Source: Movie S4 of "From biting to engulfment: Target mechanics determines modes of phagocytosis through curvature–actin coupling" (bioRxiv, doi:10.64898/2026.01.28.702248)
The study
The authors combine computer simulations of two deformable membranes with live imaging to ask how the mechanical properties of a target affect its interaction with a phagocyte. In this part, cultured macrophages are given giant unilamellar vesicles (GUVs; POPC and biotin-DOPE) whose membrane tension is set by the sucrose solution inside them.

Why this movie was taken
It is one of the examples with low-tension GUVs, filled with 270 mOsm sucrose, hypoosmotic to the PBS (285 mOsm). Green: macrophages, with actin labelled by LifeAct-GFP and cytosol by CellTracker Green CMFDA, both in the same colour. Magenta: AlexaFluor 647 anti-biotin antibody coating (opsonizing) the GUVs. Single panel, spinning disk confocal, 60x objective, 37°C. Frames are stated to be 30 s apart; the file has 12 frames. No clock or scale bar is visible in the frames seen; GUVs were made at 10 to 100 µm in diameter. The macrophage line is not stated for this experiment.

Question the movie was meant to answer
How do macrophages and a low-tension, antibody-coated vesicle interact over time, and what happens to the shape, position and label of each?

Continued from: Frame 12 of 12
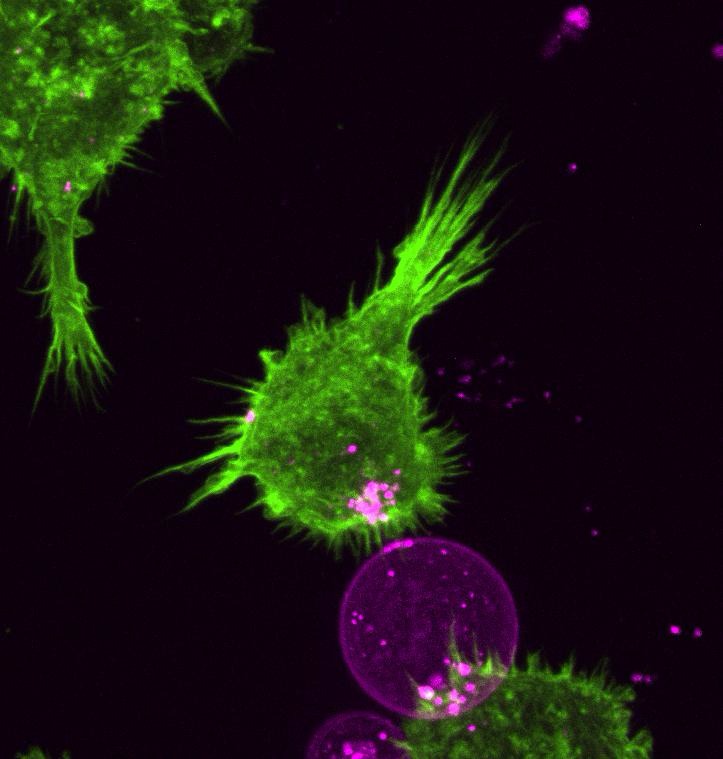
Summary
Macrophages recognise the antibody coat, probably through Fcγ receptors, and pull on the vesicle with actin. The low-tension GUV should yield locally because its membrane has slack. At 0 min (frame 1) two macrophages touch it, and a dim lobe of the elongated one already overlaps a quarter of its face. By 1–1.5 min (frames 3–4) this cell has moved its rear toward the GUV, covers nearly half of its face, and builds an actin-rich belt where antibody gathers. The attempted cup then shrinks: coverage falls to about a quarter at 3 min (frame 7), about a tenth at 4.5 min (frame 10), and none by cell body at 5.5 min (frame 12). As it withdraws, antibody clumps move from the vesicle's face to the cell, about a third of the cluster past the GUV edge at 3.5 min (frame 8), half at 4.5 min, and nearly all at 5.5 min. Rearward actin flow probably drags coat and membrane inward. The second macrophage holds actin spikes and clumps on the opposite side. The vesicle stays round and is never engulfed.

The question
The movie answers this partly. Contact, a partial cup, coat gathering, inward transfer and separation are clear, and favour nibbling (trogocytosis) over whole engulfment within 5.5 min. The macrophage shortens and rounds up; its rear fan slides about two-thirds of a GUV diameter toward the vesicle by 1.5 min, then stops. The GUV shifts toward the second cell, pushed by the first or pulled by the second, without visible deformation. Label changes from a patchy coat to clumps at the contact, then a cluster over the macrophage. Scission and internalisation remain unproven without depth information. The label marks antibody, not lipid, though in other work lipid dye and antibody co-localise in GUV bites and low tension favours biting (PMC12716991). The study's other low-tension GUV movie also shows a partial cap that retreats and leaves antibody clumps over the cell. In its taut-GUV movie a macrophage wraps and takes in vesicles within about 2 min, but these are smaller and a larger one stays outside, so target size is a possible confounder.

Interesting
First, dim, smooth lobes precede actin-rich protrusions at the contact (frames 1–4, 6–7). Blebs may help the macrophage advance before actin fills them. I am moderately sure of the sequence, less sure they are blebs; separate membrane and actin labels with myosin II inhibition would test it.

Second, the diffuse coat falls to about 40% of its starting brightness while vesicle size changes little. Almost half of that loss comes in one interval (frames 2–3), as antibody gathers at the contact; steady bleaching alone would not do this, but a focus change could. Antibody may be concentrated and removed faster than membrane. I am unsure; lipid dye, summed z-stacks and an untouched GUV would separate these.

Third, the macrophage separates after gathering coat, while the second cell holds on. Local coat depletion, satiation or a tug-of-war could cause release. Separation is clear, its cause is a guess; single-cell contacts, coat-density measurements and micropipette-held GUVs would distinguish these.

